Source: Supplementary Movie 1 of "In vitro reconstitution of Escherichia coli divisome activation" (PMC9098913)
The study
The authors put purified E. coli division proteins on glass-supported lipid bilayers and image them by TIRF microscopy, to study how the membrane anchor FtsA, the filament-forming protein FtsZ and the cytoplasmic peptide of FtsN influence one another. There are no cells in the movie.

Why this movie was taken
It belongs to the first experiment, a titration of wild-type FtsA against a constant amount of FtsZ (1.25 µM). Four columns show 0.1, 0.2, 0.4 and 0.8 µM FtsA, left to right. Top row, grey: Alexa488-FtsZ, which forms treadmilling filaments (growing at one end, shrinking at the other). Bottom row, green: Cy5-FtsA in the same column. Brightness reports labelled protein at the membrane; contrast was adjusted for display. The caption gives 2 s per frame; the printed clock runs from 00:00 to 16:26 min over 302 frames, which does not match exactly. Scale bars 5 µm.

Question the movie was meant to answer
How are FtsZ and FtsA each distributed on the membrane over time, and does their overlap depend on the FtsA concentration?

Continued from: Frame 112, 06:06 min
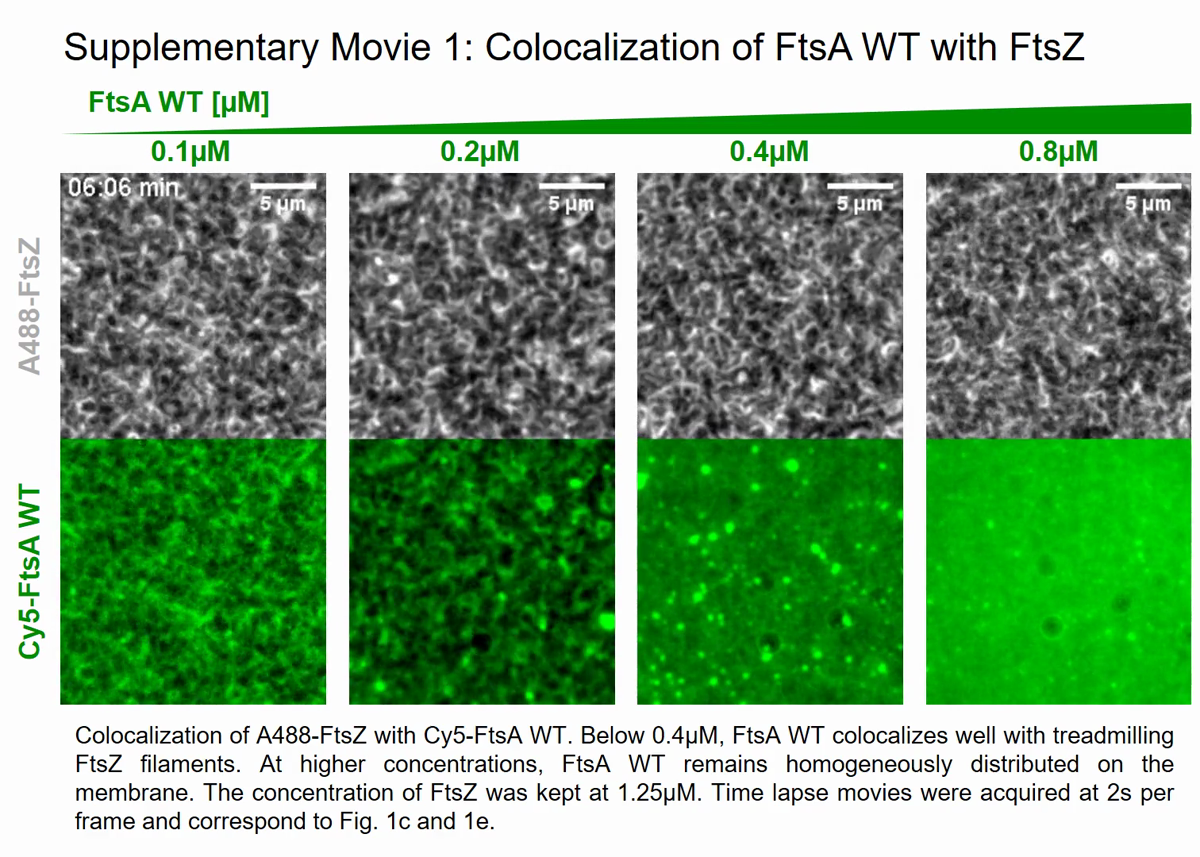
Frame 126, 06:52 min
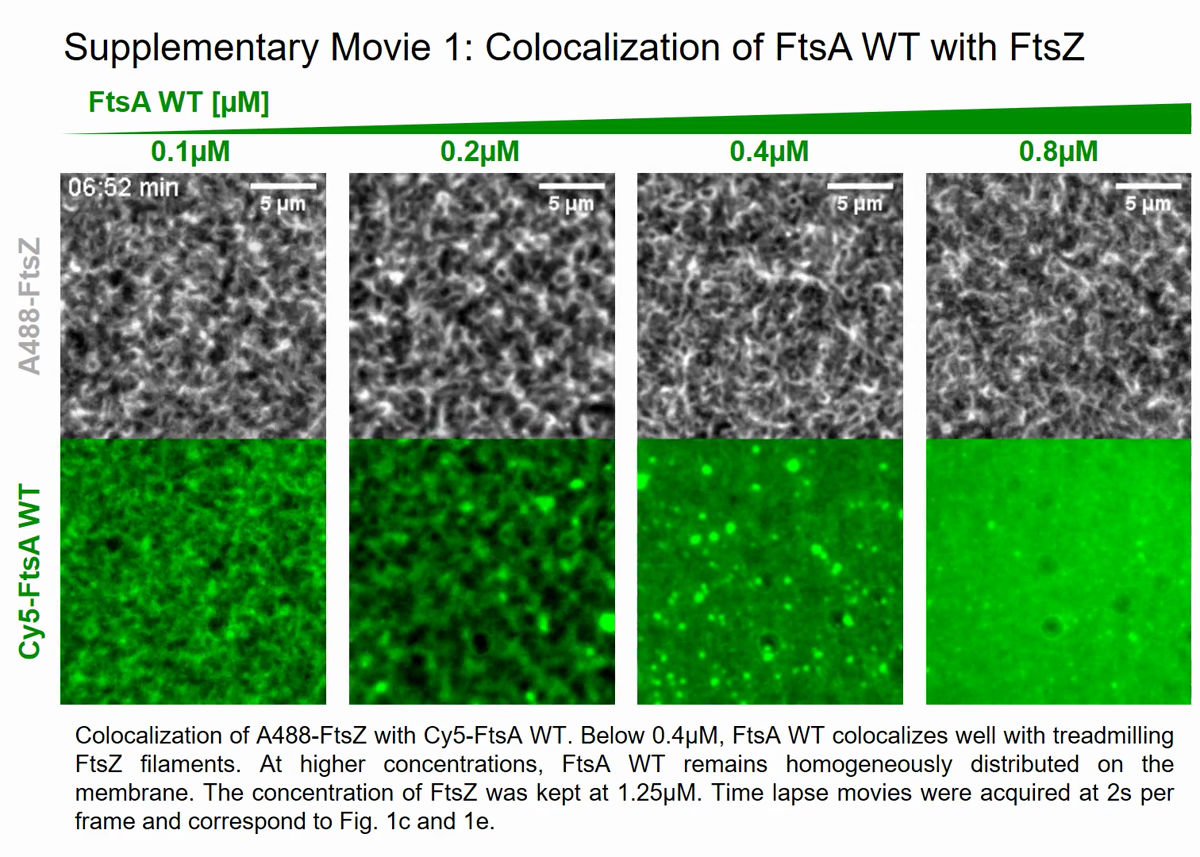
FtsZ is bundling again at 0.4 µM FtsA, so the gathering seen around 02:00–02:38 was not a one-off. From the fine mesh at 06:06, thicker arcs appear by about 06:22. By 06:36 several filaments converge on a bright, branched streak, and by 06:52 a long, thin strand runs from it. Nearby mesh stays sharp, so this is local reorganisation rather than refocusing. Treadmilling filaments probably meet, align and stick side by side, with new growth extending the bundle. The FtsA layer below shows no visible matching streak, at most a rise of about 2%, so even densely gathered FtsZ barely concentrates abundant anchor.

At 0.8 µM, the compact FtsZ ring of 06:06 dims and loosens, but a curl still marks its place at 06:52 over uniform FtsA, so its closed path fades gradually rather than breaking at once.

At 0.2 µM, the matched rings are no longer recognisable by 06:52. FtsA blurs from about 06:28 and FtsZ looks coarser, probably focus drift again, so this does not show that FtsA has left the filaments. At 0.1 µM both remain finely filamentous.

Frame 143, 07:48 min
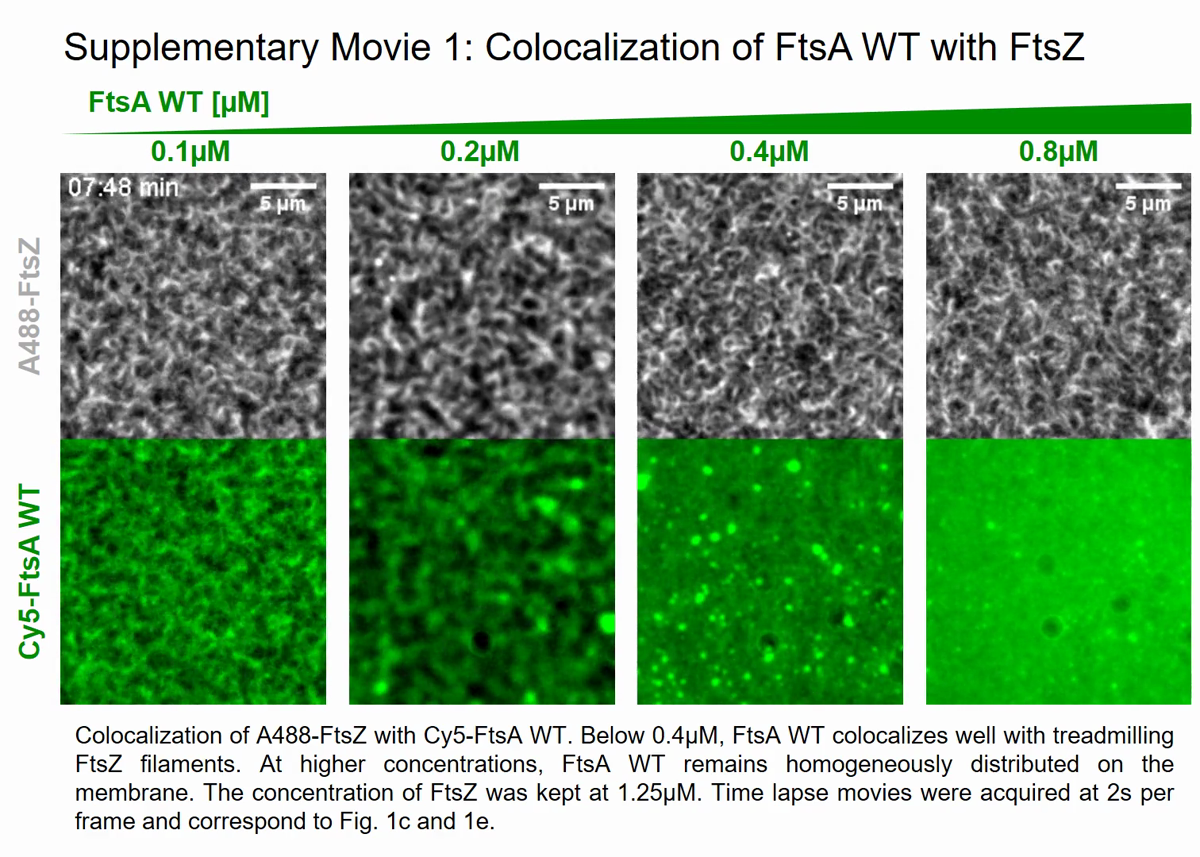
FtsZ unbundles gradually at 0.4 µM FtsA. The thin strand is gone by about 07:02–07:12, but the bright branched streak, which gathered within about 30 s, thins more slowly and merges into the mesh only by about 07:30. Small closed loops stand out where the mesh is open around 07:22, and these too have merged into fine, curved mesh by 07:48. Continued subunit loss probably dismantles the bundle, while freed or newly grown filaments curl along their intrinsic curvature. The FtsA layer beneath shows neither streak nor loops to the eye, so abundant anchor supports both arrangements without visibly copying them.

At 0.2 µM, FtsZ over the large FtsA punctum is dense again by about 07:20 after being sparse around 06:00–06:30, and it remains dense through 07:48, adding to the case for fluctuating capture there. FtsA remains uneven, but blur still prevents matching it to individual filaments by eye.

At 0.1 µM, both proteins keep rearranging as dense filamentous networks. At 0.8 µM, FtsZ remodels over nearly uniform FtsA, so the concentration-dependent split persists.

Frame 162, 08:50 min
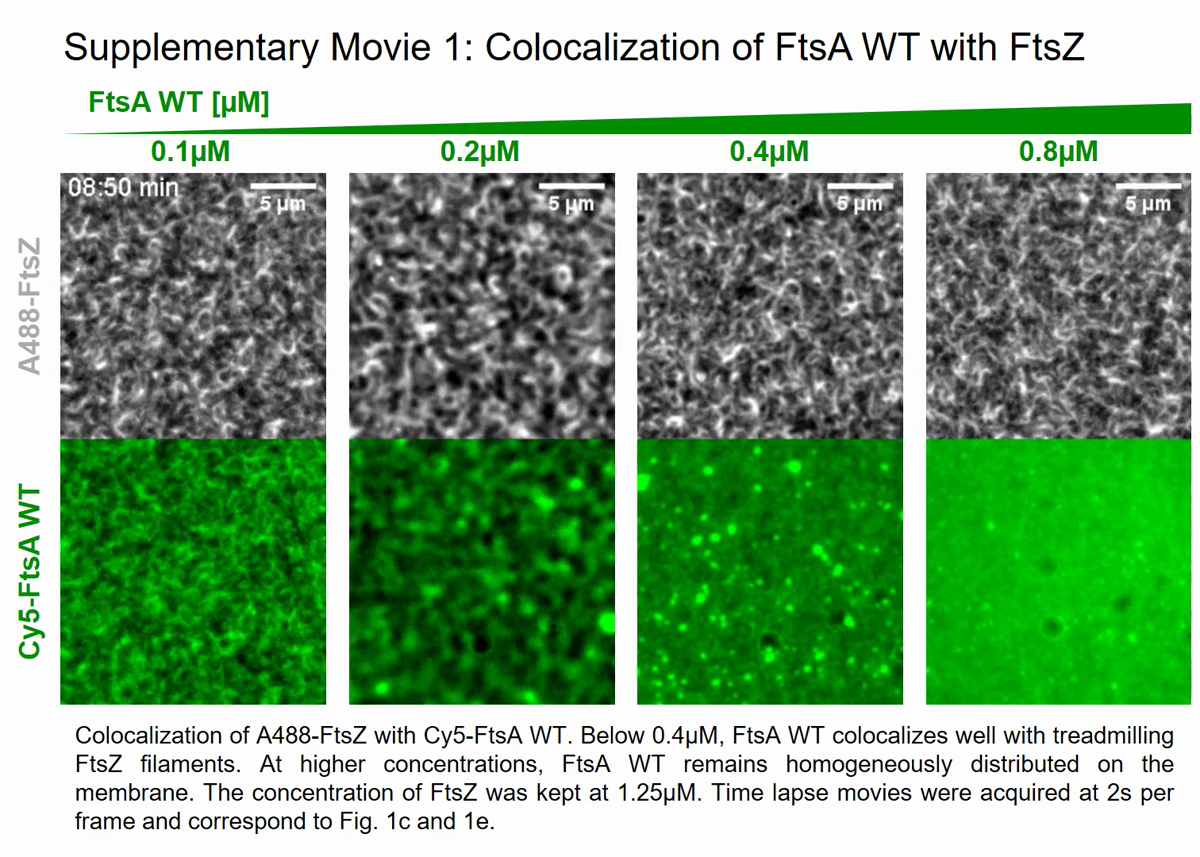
FtsZ keeps exchanging its filaments at all four FtsA concentrations, and a ring again emerges from this turnover at 0.2 µM. A small closed FtsZ loop sharpens by about 08:40 and keeps its place through 08:50. A curved filament has probably closed on itself, with subunit addition temporarily balancing loss. FtsA remains uneven there but too blurred to show a matching ring. In the same column, one tiny FtsZ spot stays fixed throughout the minute while the surrounding filaments change; it is probably an aggregate or trapped protein outside the treadmilling cycle.

At 0.1 µM, FtsZ rearranges into many short arcs, and FtsA keeps a similarly fine filamentous texture, consistent with the anchor rebinding as filaments turn over. At 0.4 and 0.8 µM, FtsZ arcs and loops form over FtsA that stays even to the eye. The FtsA puncta at 0.4 µM hold their places while the filaments change, so they are outside this turnover, but they are not neutral: FtsZ still leaves a clear centre at the largest one. The split in overlap persists near nine minutes.

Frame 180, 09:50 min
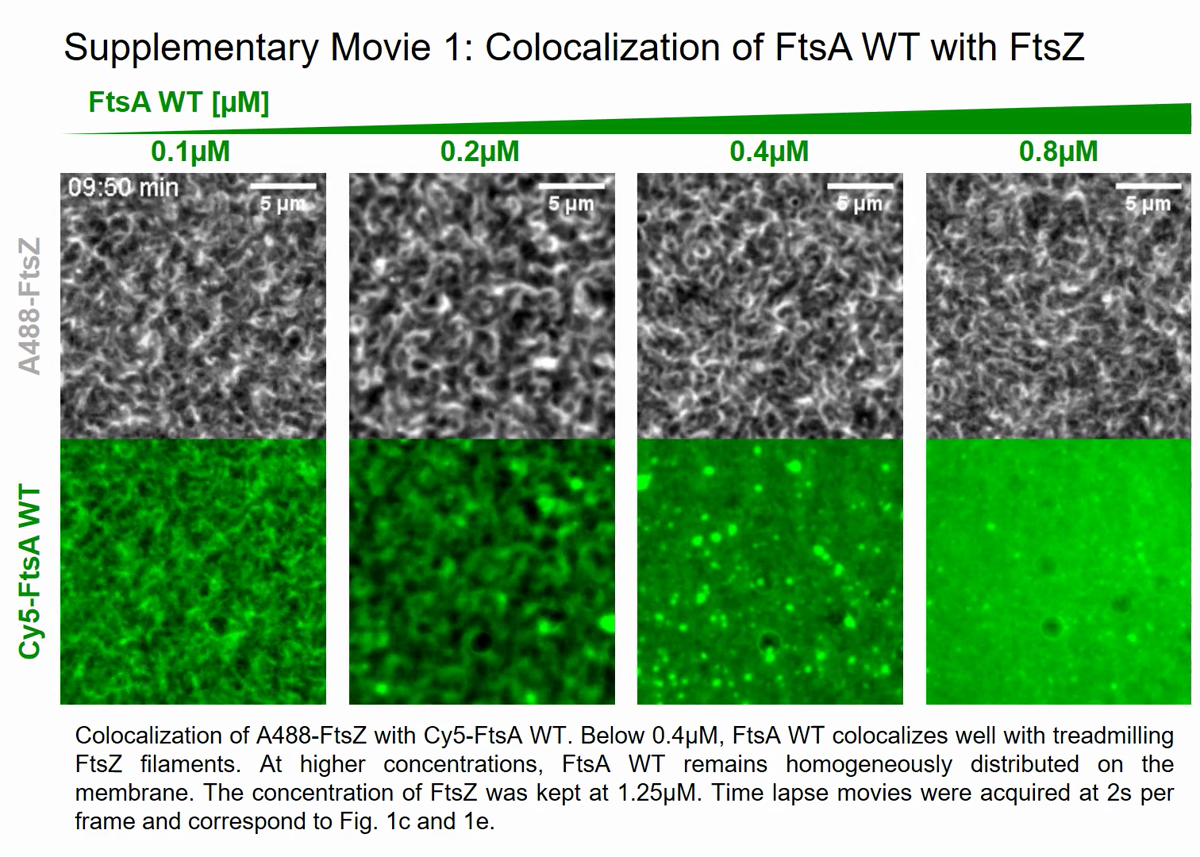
FtsZ at 0.2 µM FtsA shows two lifetimes within the same dynamic network. An elongated closed loop is clear by about 09:20 and 09:30, opens by 09:40 and is gone at 09:50, probably because subunit loss outpaced addition along its path. A compact bright FtsZ patch nearby also stands out by 09:20 but holds its place through 09:50. Allowing for the constant offset of about 0.5 µm between the channels, it forms beside and partly over an FtsA punctum that was already there, and FtsA at the site brightens and broadens as FtsZ gathers. Clustered anchor may have caught filaments, which then brought more FtsA with them; a trapped aggregate containing both proteins is also possible. The tiny fixed spot noted at 08:50 persists, favouring material outside normal turnover.

FtsA at 0.2 µM regains curved, thread-like texture as both proteins sharpen toward 09:50. This supports focus drift, rather than detachment from FtsZ, as the cause of the earlier smearing.

At 0.1 µM both networks keep rearranging, while at 0.4 and 0.8 µM FtsZ remodels over an FtsA layer that stays even to the eye.

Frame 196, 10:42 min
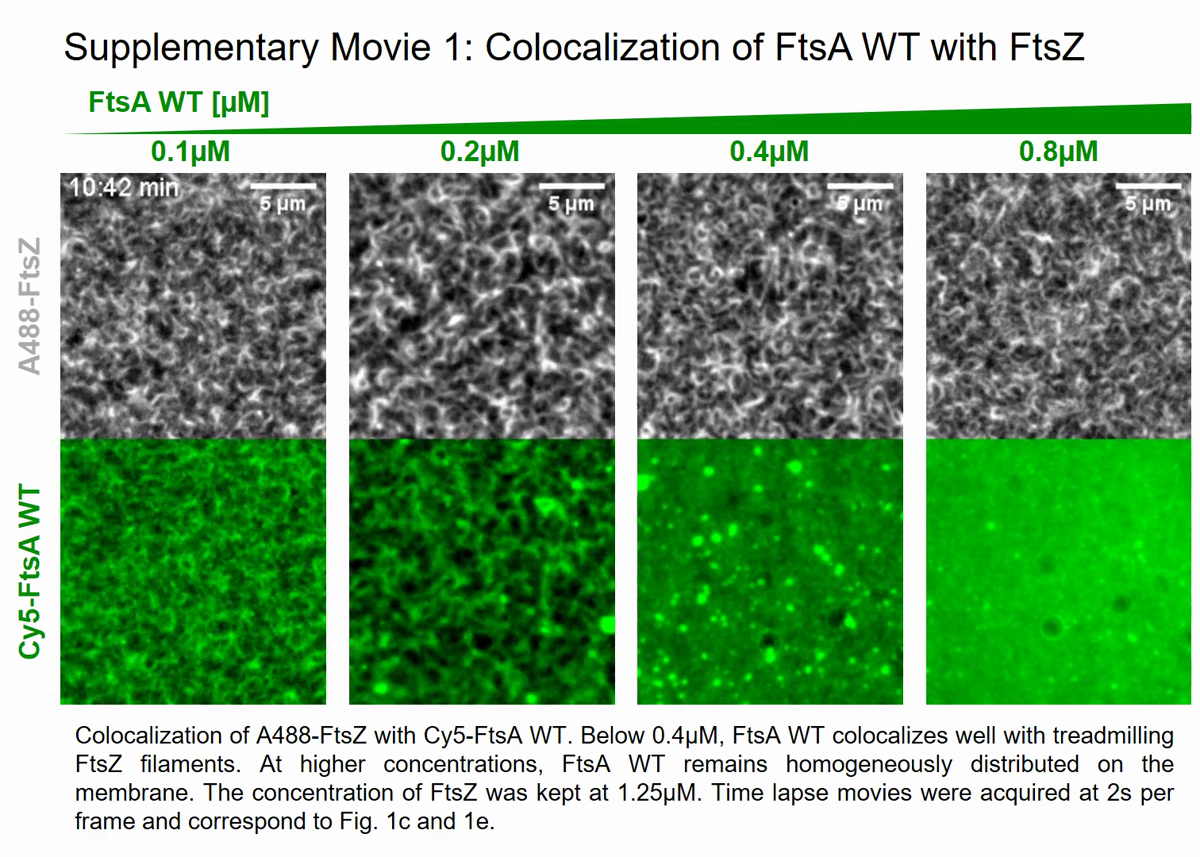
FtsZ at 0.2 µM FtsA dismantles the compact patch noted at 09:50: it stays bright through about 10:06, weakens by 10:16–10:26 and has lost its outline by 10:42. FtsA that had gathered with it begins to fade too, while the older punctum at its side remains. A permanently trapped aggregate is therefore less likely than a tight bundle, caught near the punctum, that turnover eventually takes apart. The tiny fixed FtsZ spot nearby remains, so it still looks like material outside the cycle.

As both proteins sharpen in that column, FtsA regains a clear mesh of curved threads. By 10:42 a long strand of FtsA lies at the same place as an FtsZ strand, near where the patch dissolved. This is further position-matched evidence that scarce anchor is held along particular filaments, and it supports focus drift as the cause of the earlier smearing.

At 0.4 µM, FtsZ gathers into short, roughly parallel streaks beside sparser gaps, yet FtsA shows neither streaks nor gaps to the eye beneath them. At 0.1 µM both proteins become finer-textured, and at 0.8 µM FtsZ arcs keep changing over nearly uniform FtsA.

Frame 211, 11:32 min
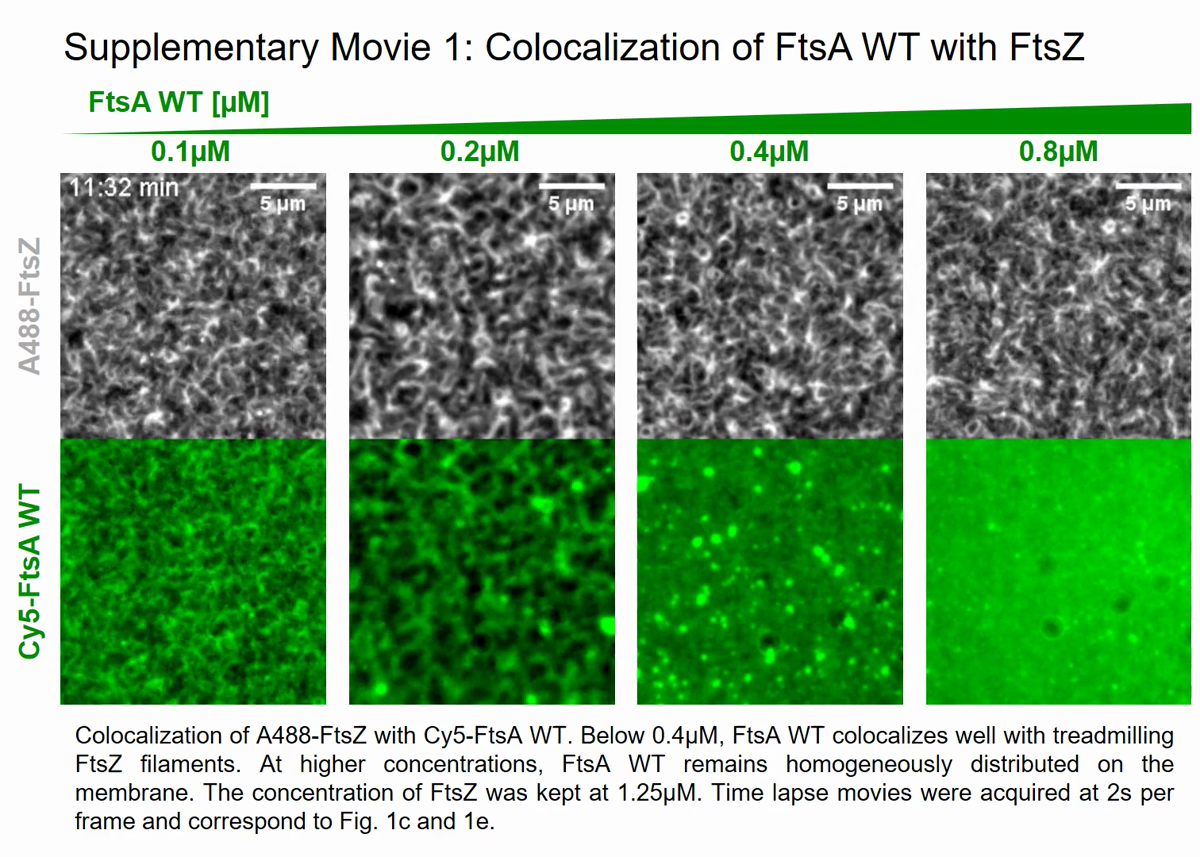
FtsZ closes into compact bright rings at both high FtsA concentrations. One at 0.4 µM and another at 0.8 µM take shape from about 11:00, are distinct by 11:26 and hold their places through 11:32. Each probably formed when a curved filament or thin bundle met its own tail; brighter segments circle the 0.4 µM ring in one sense at roughly 40 nm/s, as expected if filaments treadmill around it. FtsA shows no hollow ring at either site, but at 0.4 µM it brightens by several percent beneath the ring from about 11:29. Abundant anchor is therefore drawn in slightly by the densest FtsZ, though most of the layer ignores it. The parallel FtsZ streaks and sparse gaps seen at 0.4 µM at 10:42 have also dispersed into mesh.

At 0.2 µM, FtsZ gathers again over the large FtsA punctum: a star-like patch is clear by 11:06 and remains at 11:32. Such repeated gathering favours a fixed site that captures filaments to a varying degree. FtsZ opens wider gaps nearby, and FtsA shows similarly placed dark gaps along the upper edge, as expected if scarce anchor is largely held by filaments, although FtsA blurs again from 11:26.

At 0.1 µM both proteins remain finely filamentous while rearranging.

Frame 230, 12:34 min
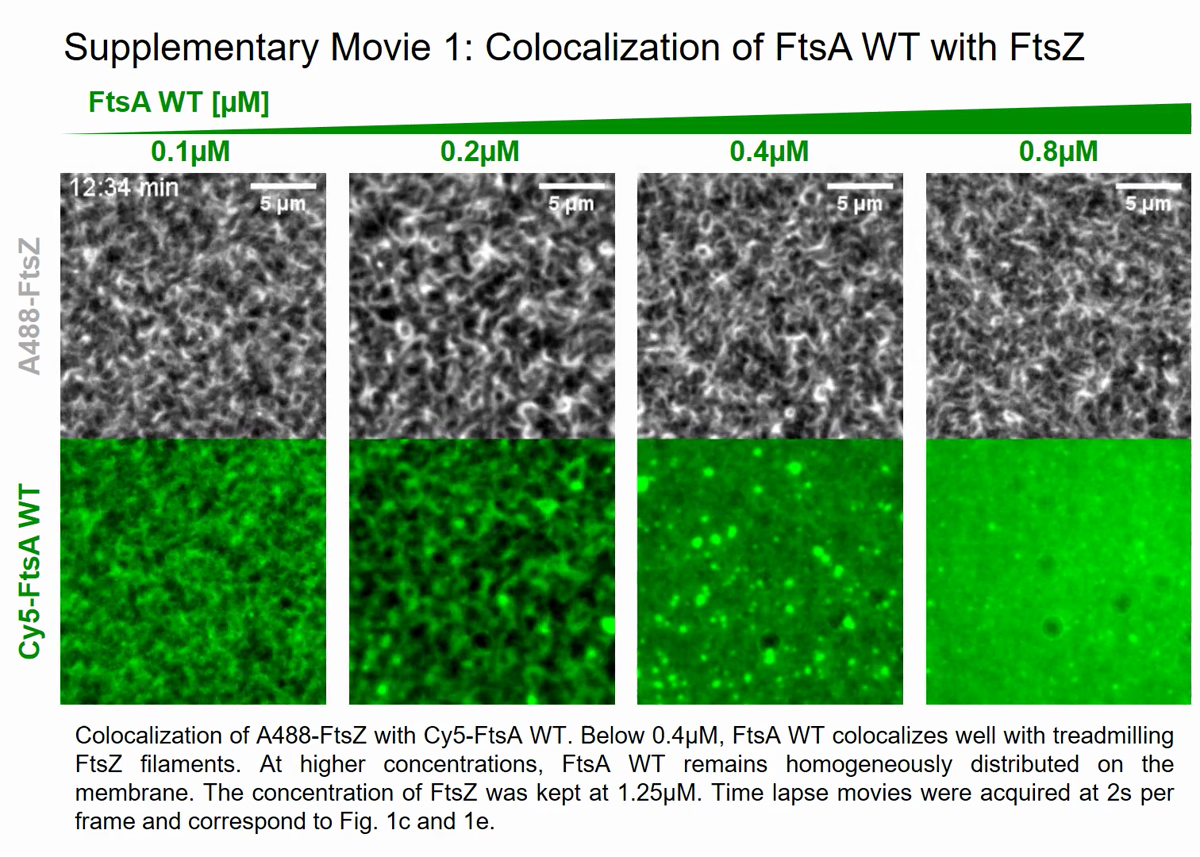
FtsZ again builds and dismantles closed rings at 0.2–0.8 µM FtsA. The compact rings of 11:32 have lost their outlines by about 12:20 at 0.4 µM and 12:10 at 0.8 µM, and the slight FtsA brightening beneath the 0.4 µM ring fades with it. At 0.4 µM, another ring, closed by about 11:40, is still distinct at 12:34, also over slightly raised FtsA around 12:09, and a thick, curled bundle has formed elsewhere; at 0.8 µM, FtsZ gathers beside sparse gaps. FtsA otherwise stays even, so gathering or losing filaments changes abundant anchor only a little. Most of that FtsA is probably held by the membrane or by self-association rather than by FtsZ tails.

At 0.2 µM, the FtsZ patch over the large FtsA punctum shrinks to a compact spot by about 12:05–12:15 and is lost by 12:29, while the punctum remains. Small FtsZ rings are visible elsewhere from about 11:42 onward. One distinct at 12:34 has a compact FtsA signal at the same place, consistent with scarce anchor collecting on dense, curved filaments, though blur hides any hollow centre.

At 0.1 µM both networks rearrange and soften together by 12:34, probably through focus drift.

